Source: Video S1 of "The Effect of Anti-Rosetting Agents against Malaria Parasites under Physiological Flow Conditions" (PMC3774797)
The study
The authors set up a closed perfusion assay for rosetting, in which a human red cell infected with Plasmodium falciparum binds two or more uninfected red cells. They compare rosetting, with and without antibodies or drugs meant to disrupt it, in static wet preparations and under flow.

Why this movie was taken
It shows the cells while they are moving; the assay's measurements come from still images taken just after the flow is stopped. A culture of the rosetting strain IT/PAR+ (5% of red cells infected, 1% haematocrit) is perfused at a wall shear stress of 0.5 dyn/cm2, a value used to mimic the microvasculature. No antibody or drug is mentioned. Single grey transmitted-light view, 20× objective, inverted microscope, recorded at 30 frames per second; 427 frames. No fluorescence colour is visible, so infected and uninfected cells are not marked apart. No clock, scale bar or labels; whether playback is real time is not stated.

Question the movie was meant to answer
How do the cells of a rosetting culture look, and how are they arranged relative to one another, while carried by flow?

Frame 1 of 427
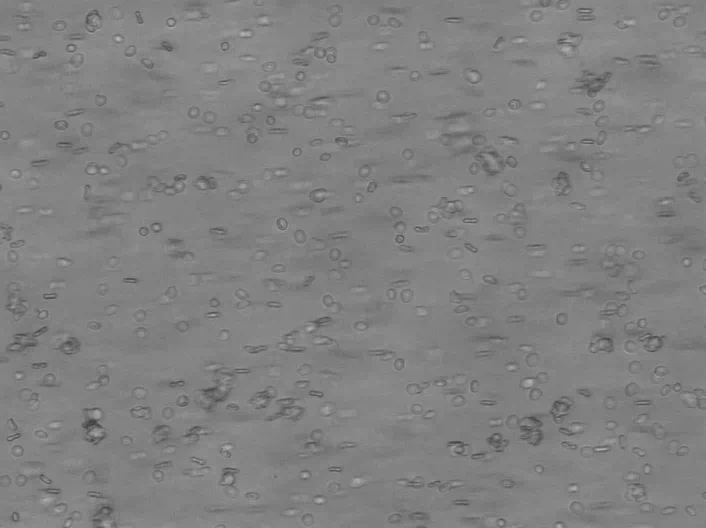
This culture mixes uninfected human red cells with about 5% carrying *Plasmodium falciparum*. Other work shows that the parasite exports the adhesin PfEMP1 to the infected cell's surface, where in rosetting strains it binds receptors on uninfected cells, such as complement receptor 1, heparan sulfate or blood group sugars. An infected cell thereby gathers a shell of neighbours, a rosette, which could help obstruct small vessels. Fluid shear at 0.5 dyn/cm2 pulls on these bonds, so the movie can show whether the clusters hold together while carried along, with no drug or antibody mentioned.

Most red cells are travelling singly: the same biconcave cells appear as round discs face-on and short rods edge-on, so they take many orientations, probably because they tumble in the shear. Many rods lie along the streaming axis. Faint streaks parallel to that axis are probably faster cells at other depths, blurred during the exposure.

Among the single cells, compact clumps of several overlapping cells already exist under flow, consistent with rosettes. Without a marker, an infected centre cannot be confirmed, and looser pairs and chains may be rouleaux-like contacts or chance overlap in projection. Whether the clumps persist as units requires later frames.

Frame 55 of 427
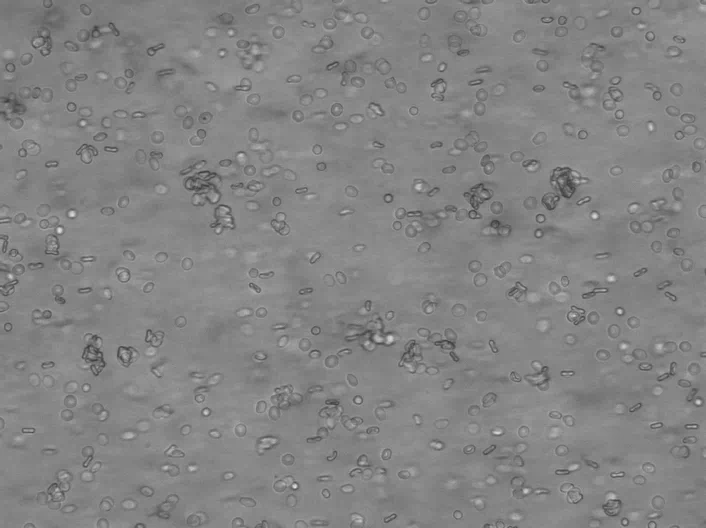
The clumps behave as bound units: several groups ride the flow together for at least the last 18 or so frames, keeping their rough outlines and relative spacing while individual cells shift or turn. One large aggregate keeps its two adjoining lobes as it travels, moving somewhat faster than another dense clump. Chance overlap would probably separate among cells moving at different speeds, so adhesion is the better explanation, fitting PfEMP1-mediated rosetting; rouleaux-like contacts remain possible, and infected centres are still unmarked. The larger masses may be several rosettes joined together.

The flow driving them is not steady. It all but stops for about a frame near frame 8, when nearly every cell, including those that had been streaks, turns sharp; the streaks were therefore fast cells, not debris. It then recovers, and between about frames 24 and 32 the same cells and clumps slow from well over one cell diameter per frame to less than half. So the crisper, more crowded view comes from slower flow, and the sharper clumps need not be newly formed. The shear on their bonds presumably fell too; the pump is a likely but unseen cause. Edge-on cells now lie at many angles, so the earlier impression of alignment along the stream weakens.

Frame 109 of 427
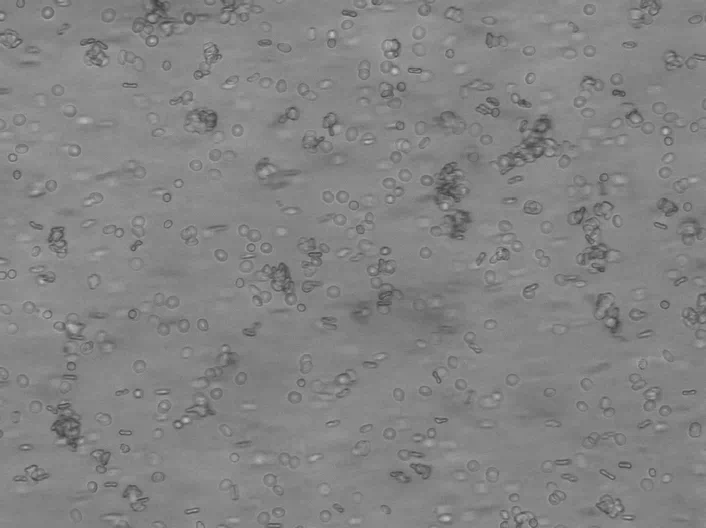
The flow keeps bringing in new cells, so most aggregates now in view are not those seen at frame 55, and their larger or taller outlines do not show growth. The aggregates still seem to travel as units: over the last 18 or so frames, a pair of large clumps moves downstream, each remaining a dense mass. They enter touching end to end in projection, then the gap between them widens from about frame 100. They probably ride at different depths, though a weak link giving way is also possible.

This happens during a surge. From about frame 92 to 105 clumps advance nearly twice as far per frame as just before, then slow to roughly half that by frame 109. Tracked clumps slow together, so the flow itself changes and a shift of focus is not needed to explain the streaks that came and are now fading. Being many cells thick, the large clumps probably reach into faster fluid, where shear should strain their bonds hardest, yet neither visibly sheds cells through the surge. That is consistent with strong PfEMP1-mediated binding, although brief detachments could be missed. Single cells remain free around them, tumbling as discs and rods.

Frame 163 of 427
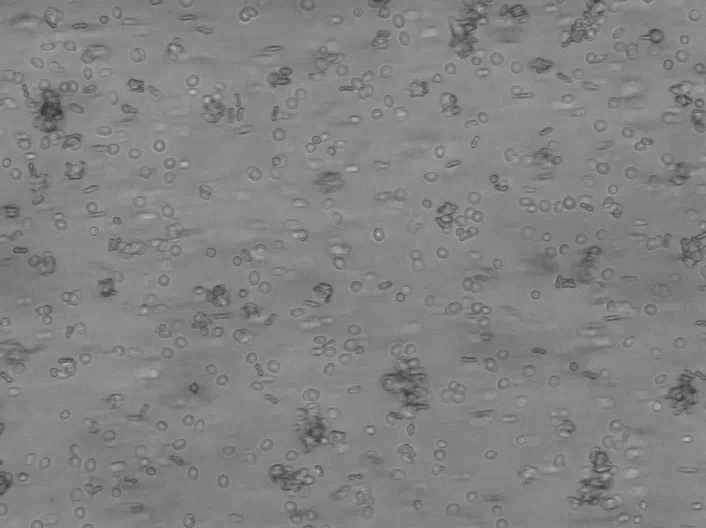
The clusters keep holding together while the flow that carries them first creeps, then quickens, stops and restarts. Sharp cells move slowest, and look crispest, around frames 112 to 118, then gradually double their pace. Near frame 138 everything in view stands still for about a frame before regaining speed within a few frames. One dense clump, which appears to be the same one seen upstream at frame 109, crosses most of the field through all of this as a compact mass, covering more distance per step later than at first. A shared stop cannot come from refocusing or from settling, so the flow itself pulses. An earlier stop near frame 8 came about 130 frames before, which suggests a repeating cycle, probably of the perfusion pump.

In the last 9 or so frames, three neighbouring dense clumps move downstream, the leader pulling ahead while the two behind keep their spacing. The leader probably rides in faster fluid. None visibly breaks up, so their internal bonds apparently withstand these changes in shear, as expected of PfEMP1-mediated rosetting, though brief losses could be missed. Most single cells remain free, showing that the crowding does not gather every cell into clumps.

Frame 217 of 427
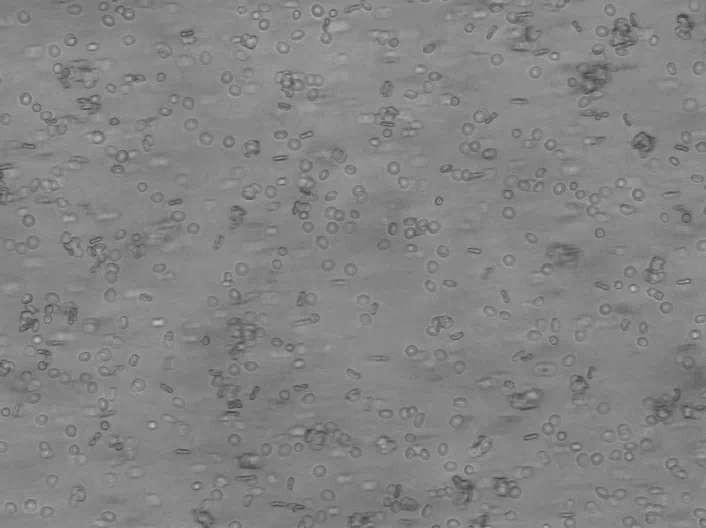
The aggregates keep travelling as bound units, and the view looks emptier of large masses because the flow has carried them out, not because they dissolved. Early on, the leading clump of the earlier trio pulls further ahead while the two behind stay together, apparently touching end to end just before they leave. They may be one linked, two-lobed aggregate, as when rosettes share cells. Their replacements are mostly smaller or looser, so this probably reflects uneven delivery of clusters.

The flow gains speed over most of this interval: sharp cells go from about half a cell diameter per frame to nearly one by frame 210, then slow sharply. One dense clump, only about two cell diameters across and so about the size of a single rosette, stays compact over the last 18 or so frames as it speeds up and then slows with the flow. That fits multiple PfEMP1 bonds sharing the shear load, although its infected centre is unmarked.

A different population is also appearing: about ten single, face-on discs now creep along at less than a tenth of their neighbours' pace, against about four at frame 163. They have probably settled onto the channel floor, where weak adhesion could also hold them.

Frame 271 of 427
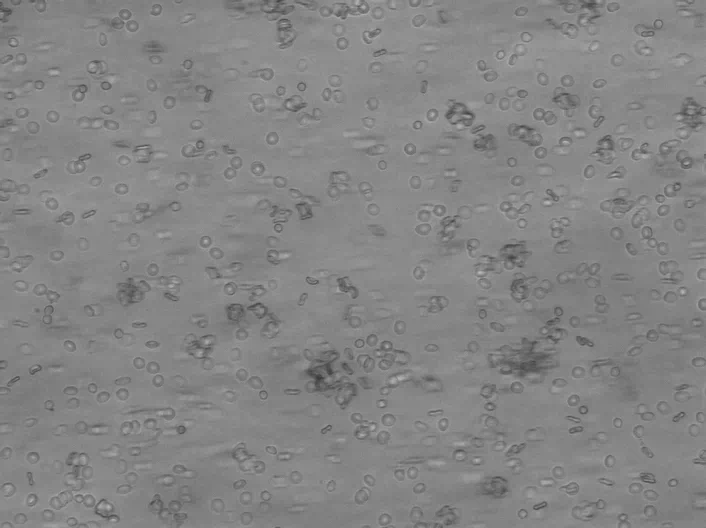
The aggregates still travel as bound units, and the view again fills with large clusters because the flow brings new ones in, not because rosettes formed here. Two clumps in neighbouring streamlines roughly keep their spacing over the last 27 or so frames. Their outlines vary, probably as they tumble, so a few lost cells could go unnoticed, but neither breaks up. A smaller cluster beside one of them steadily lags, so those two were probably never firmly joined. This cohesion survives another pulse: near frame 267 the flow almost halts, the whole field sharpens for about a frame, and by frame 270 the cells have regained their pace. The halt comes about 129 frames after the one near frame 138, which strengthens the idea of a pump cycle.

About 9 frames ago a very dense mass appeared, and now two masses lie apart near its path: a lobed, fairly crisp one and, further downstream, a smeared one. This was not an aggregate splitting under shear. The smeared mass enters behind the lobed one near frame 258, lies over it at frame 262 and is clear ahead by frame 264, so a faster aggregate at another depth overtook it. Density in projection therefore does not by itself show binding; shared motion is better evidence for PfEMP1-mediated adhesion.

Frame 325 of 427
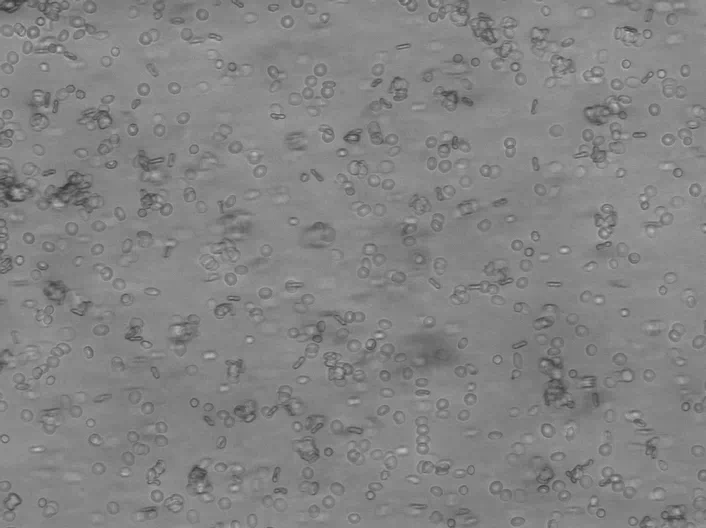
The aggregates stay bound while the flow carrying them slows. Early in the interval two large clumps each advance by long steps, then from about frame 298 both cover roughly a quarter to a third less distance per step, and cells sharpen across the field. Single cells slow in the same proportion, so this is a drop in flow rate, probably set by the pump, and not one clump settling toward the wall. Unlike the near-halts, it lasts: the lower pace holds to the current frame.

The changing shear breaks up neither clump visibly. One keeps a smaller companion beside it in nearly the same streamwise position for about 18 frames, so the two may be linked, or simply moving at equal depth. Multiple PfEMP1 bonds per infected cell would explain this cohesion. In the current frame one small cluster has several cells ringed round a centre, the expected form of a single rosette, although infection there is unmarked. Dense masses upstream are new arrivals.

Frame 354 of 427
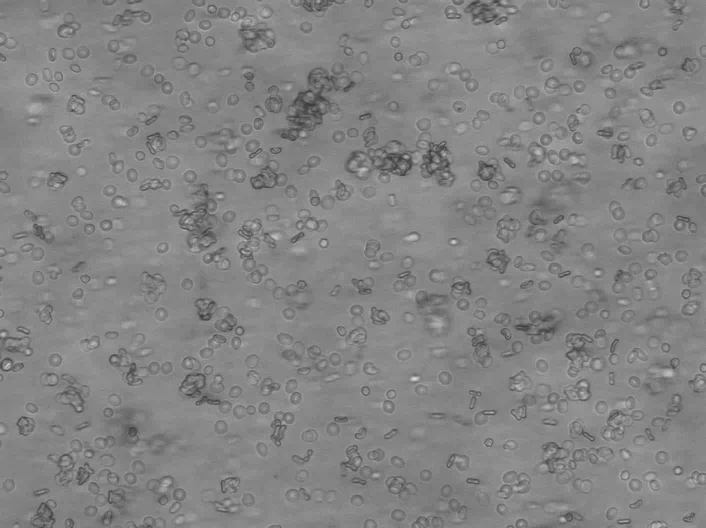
The clusters remain bound as the flow carries them, and the crowd of large ones now in view is mostly new arrivals. The two dense masses last seen upstream cross about half the field as a pair. They draw slightly closer at first, then keep a nearly constant gap from about frame 336 to 349; after that the leader slows relative to its follower and they nearly meet. A loosely linked aggregate tumbling could bring its lobes together this way, but the leader may instead have moved into slower fluid. The paler lobe now trailing them is probably a faster clump at another depth catching up, so this chain is not proof of joining.

Two other large clumps move by nearly equal steps over the last 10 to 15 frames, so the leader's slowing does not show a further drop in flow. Their outlines loosen and lengthen across the stream without visible breakup, as if cells shift while bonds hold, consistent with PfEMP1-mediated rosetting. Single cells stay free around them.

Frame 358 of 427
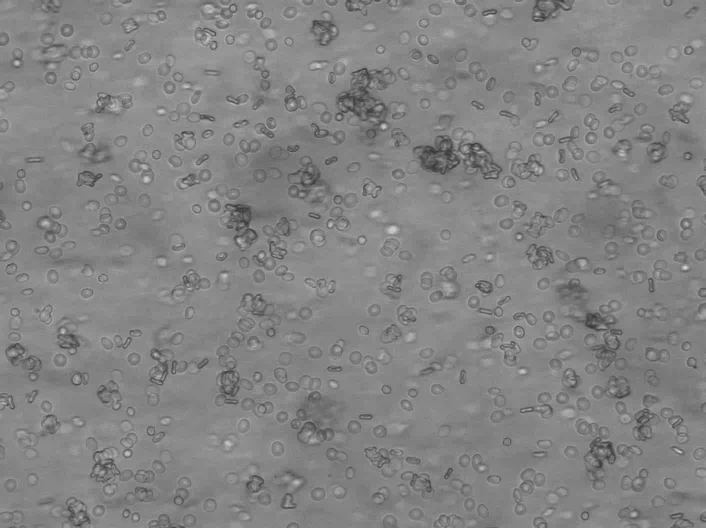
The flow is strongly layered, and large clumps tumble through it without coming apart. Sharp single cells advance about half a cell diameter per frame and the large sharp clumps about one, while two smeared masses move roughly four times as fast as those clumps, one passing smoothly along the stream. Such a speed difference supports different depths, with faster fluid away from the wall.

The tall clump shows what that gradient does: its blurred lower part trails at first, then swings ahead of its upper lobe and sharpens, while the two stay in contact. The aggregate is probably rolling as its faster side is swept forward, its bonds holding as expected of PfEMP1-mediated rosetting.

The rear of the two dense masses still gains on the leader, covering about a fifth more distance, and their outlines now touch. Contact makes a link possible but does not show one. The paler lobe closes on them and merges into the rear one's outline; it may be overtaking at another depth, or folding in as a linked aggregate turns. No clump visibly sheds cells.

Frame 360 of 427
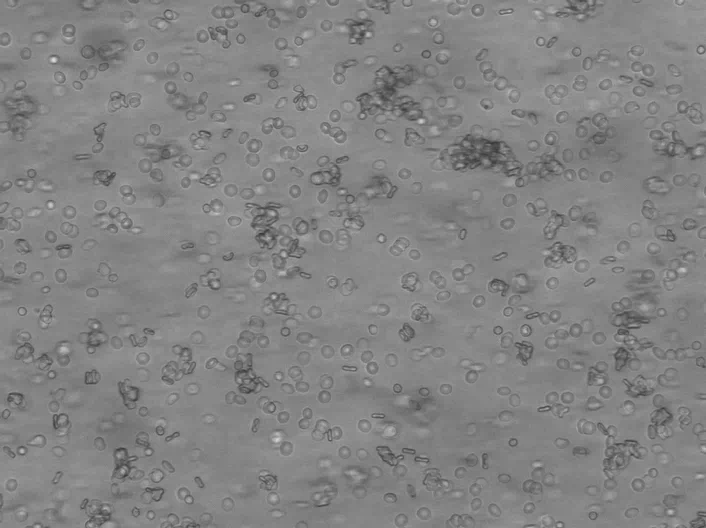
The layered flow is now sorting true clusters from chance overlaps. A blurred mass that lay over one clump moves several times faster than it, leaves it within two frames and reaches a small cluster downstream. Another faint mass likewise clears a clump it overlapped. Both were probably riding in faster fluid at another depth, not shed by those clumps.

The rear of the two dense masses keeps gaining, advancing about a third further than the leader, and their outlines merge. They may be a linked aggregate rolling its rear lobe over the front one, or one clump overtaking another, so their contact does not yet show a link.

Shear also deforms clumps. The tall one's lower part lengthens downstream while staying joined to its upper lobe, and individual cells become easier to see. Cells are probably shifting while PfEMP1-mediated bonds hold, though simple turning could look similar. No breakup is visible.

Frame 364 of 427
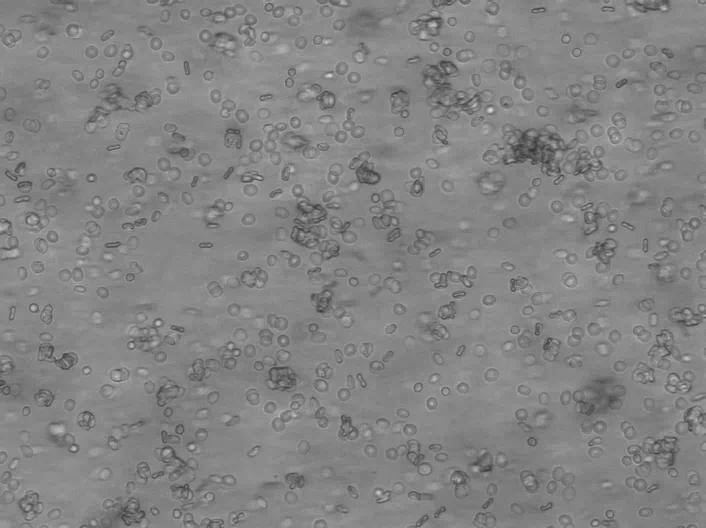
The largest aggregates travel faster than their smaller neighbours, as expected if their bulk reaches from the slow wall layer into quicker fluid. The merged dense mass advances about twice as far as nearby single cells and gains on a small cluster just downstream until their outlines touch. Its two parts have not separated, so a linked, rolling aggregate is somewhat more plausible than one clump passing another, though this interval is short.

A blurred mass farther from the wall moves roughly three times faster than the dense one yet stays together, so bonds seem to survive at more than one depth. The tall clump also keeps both lobes joined as it turns.

One small cluster changes shape, its edge-on cells swinging around it, while a bright cell at its edge moves ahead and clears it. This could be a cell shed by shear, but its steady, faster motion and defocused look favour a cell passing at another depth.

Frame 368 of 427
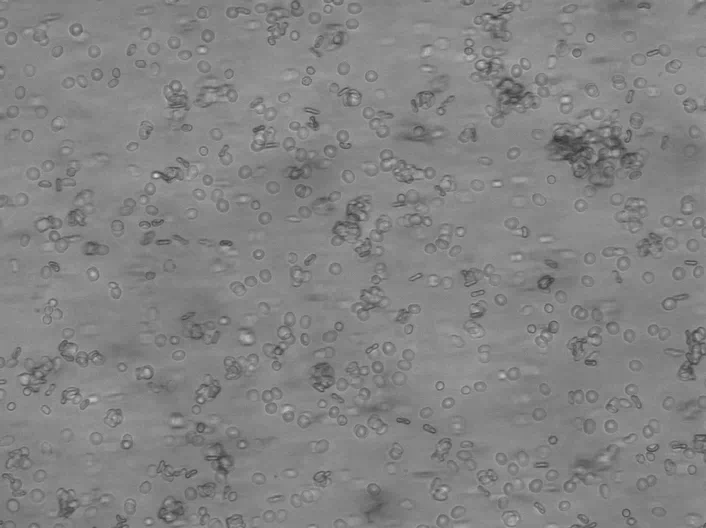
Shear is rolling the largest aggregate rather than tearing it. The trailing edge of the merged mass advances nearly twice as far as its densest part, so the whole becomes shorter along the stream and broader across it, and the densest part ends at the rear. The small cluster touched at frame 364 still appears to be in contact at the front. This strengthens the linked-aggregate reading, although a passing clump is not excluded and contact does not prove new PfEMP1 bonds.

The tall clump's two lobes advance almost together while the lower one blurs again, probably because it is turning out of focus. A compact clump in midstream opens from a dense wedge into a paler, lengthened group within four frames without visibly losing cells; turning or stretching between held cells could explain this.

A smeared mass moving several times faster overtakes a slow single cell and now surrounds it in projection, mimicking a rosette around a central cell.

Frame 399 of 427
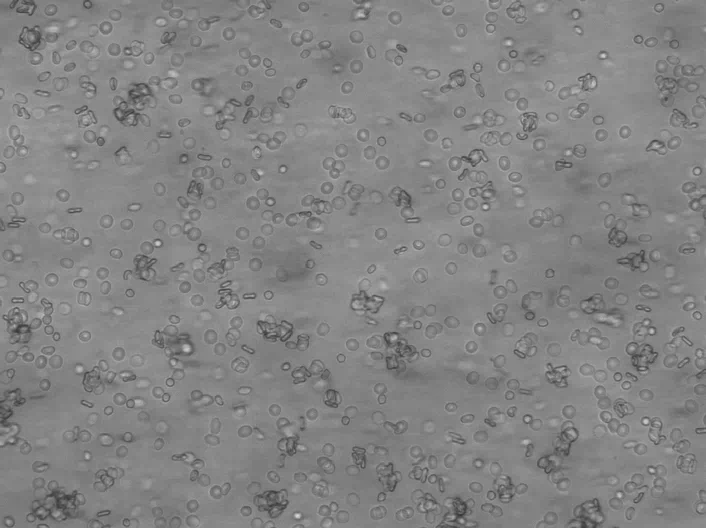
The flow almost stops once more near the end of this interval, and the clusters stay together as shear is taken off and put back. Small clumps keep a steady pace to frame 395, stand still or slip back very slightly across one frame, then regain their pace step by step and have nearly recovered by now. Neighbours and blurred masses halt together, so the flow itself paused. Similar halts came near frames 138 and 267, again about 129 frames apart (about 4.3 s at 30 frames per second), which points to a regular cycle, probably of the pump.

One small cluster keeps a curved, edge-on cell at its side for about 10 frames through the pause, consistent with a tethered red cell, although equal depth could do the same.

The merged mass leaves unsplit, drawn out obliquely. A midstream aggregate, loosely spread at first, then looks compact and later taller, probably through tumbling. Many clumps now have the size of single rosettes, but these are mostly new arrivals, not fragments; infected centres remain unmarked. Near-still single discs have meanwhile risen to about 30, so settling or weak adhesion on the channel floor continues.

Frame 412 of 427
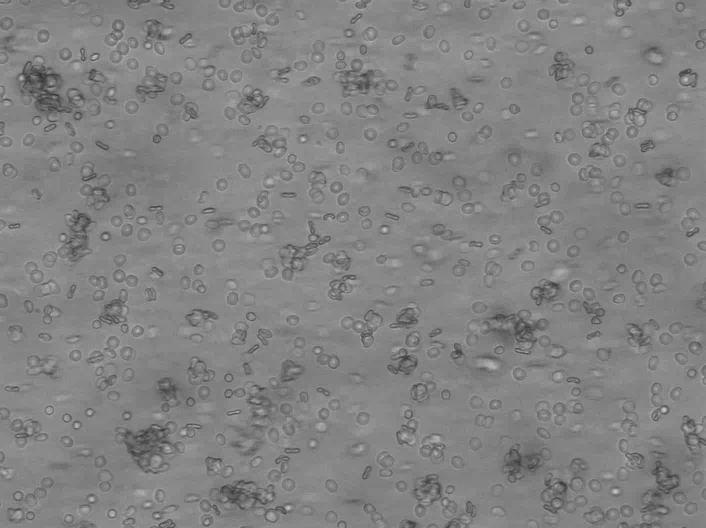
Layered flow pulls apart two clusters that entered looking single, so this interval holds the best candidates yet for shear breakup. A tall clump near the upstream edge resolves into two compact groups, the leader moving nearly twice as fast, and a loose, smeared aggregate below it separates into a slow cluster and a faster column. Weak bonds between neighbouring rosettes could have yielded while those within each held. But each pair's gap widens at a near-constant rate from the start, so clumps overlapping at different depths and sliding past one another explain it at least as well.

The fast column also brushes past a single-rosette-sized cluster in projection without capturing or slowing it, so brief apparent contact does not mean PfEMP1-mediated binding.

A newly arrived, many-celled mass moves about twice as fast as that small cluster and stays whole as its outline flares, probably by rolling. Both keep even paces: the flow has regained nearly the speed it had before the brief halt near frame 396, so the separations here come under ordinary running flow.

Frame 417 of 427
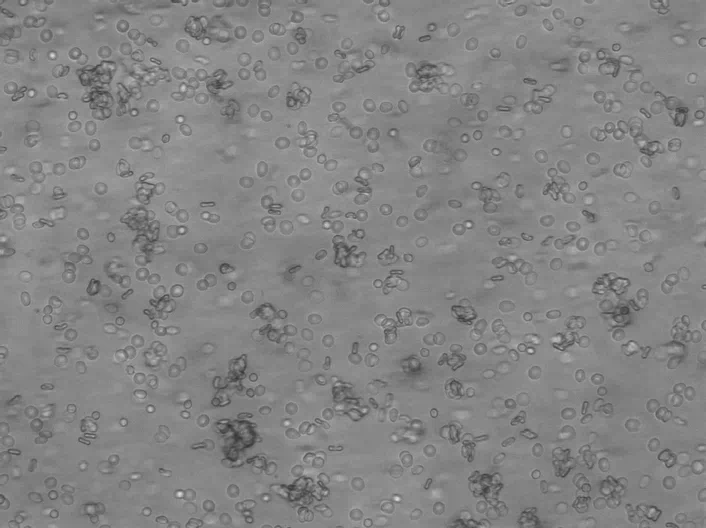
Layered flow assembles clusters in projection as readily as it separates them. In the downstream half, what looked at frame 412 like one many-celled aggregate is a blurred mass sweeping over a slower cluster, recognisable before and after by an edge-on cell at its base. The mass moves nearly three times as fast as that cluster, leaves it behind by frame 416 still whole, and now reaches a crisp clump moving a little over half as fast. Their outlines meet as what looks like one two-lobed aggregate, but the mass has just passed one neighbour without joining it, so overtaking at another depth is likelier than new PfEMP1 binding.

A small, blurred clump behind a single-rosette-sized cluster also draws nearly level. It opens into distinct cells as it sharpens and slows toward its neighbour's pace, probably entering slower fluid or rolling into focus. Equal speed permits binding but does not show it.

The fast column loses its paler lower part, which runs ahead at roughly twice its speed, supporting overlap at different depths over breakup. The large dense mass changes outline and sharpens yet stays whole at a nearly steady pace, probably rolling while its internal bonds hold.

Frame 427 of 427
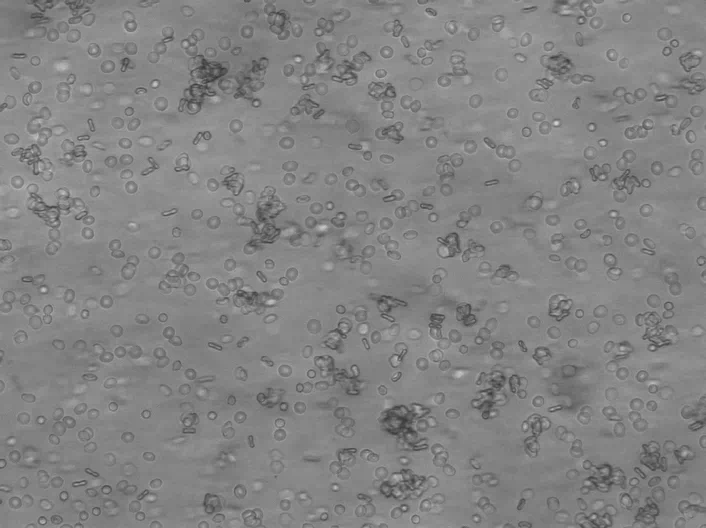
Steady, layered flow gives the clearest test yet of cohesion versus overlap. A heavily blurred mass, probably in faster fluid farther from the wall, enters near frame 419 and travels about four times as fast as the dense mass. It passes over that mass and then the clump ahead, clearing both by now without visibly dragging either along. Overlap again fails to predict binding.

The dense mass advances evenly, about twice as fast as a nearby edge-on single cell, and stays whole as its outline changes, probably by rolling. Its bonds still hold at this steady flow.

The column beside it loosens into small groups strung along the stream. Weak links between rosettes may be stretching, but depth differences and a faster small clump mixing in explain this too.

The recording ends with many single cells free among cohesive, tumbling clusters, and with about 30 single face-on discs hardly moving on what is probably the channel floor, against one or two at the start. The clusters fit PfEMP1-mediated rosetting under flow, but the movie does not exclude rouleaux-like contacts or identify infected cells.

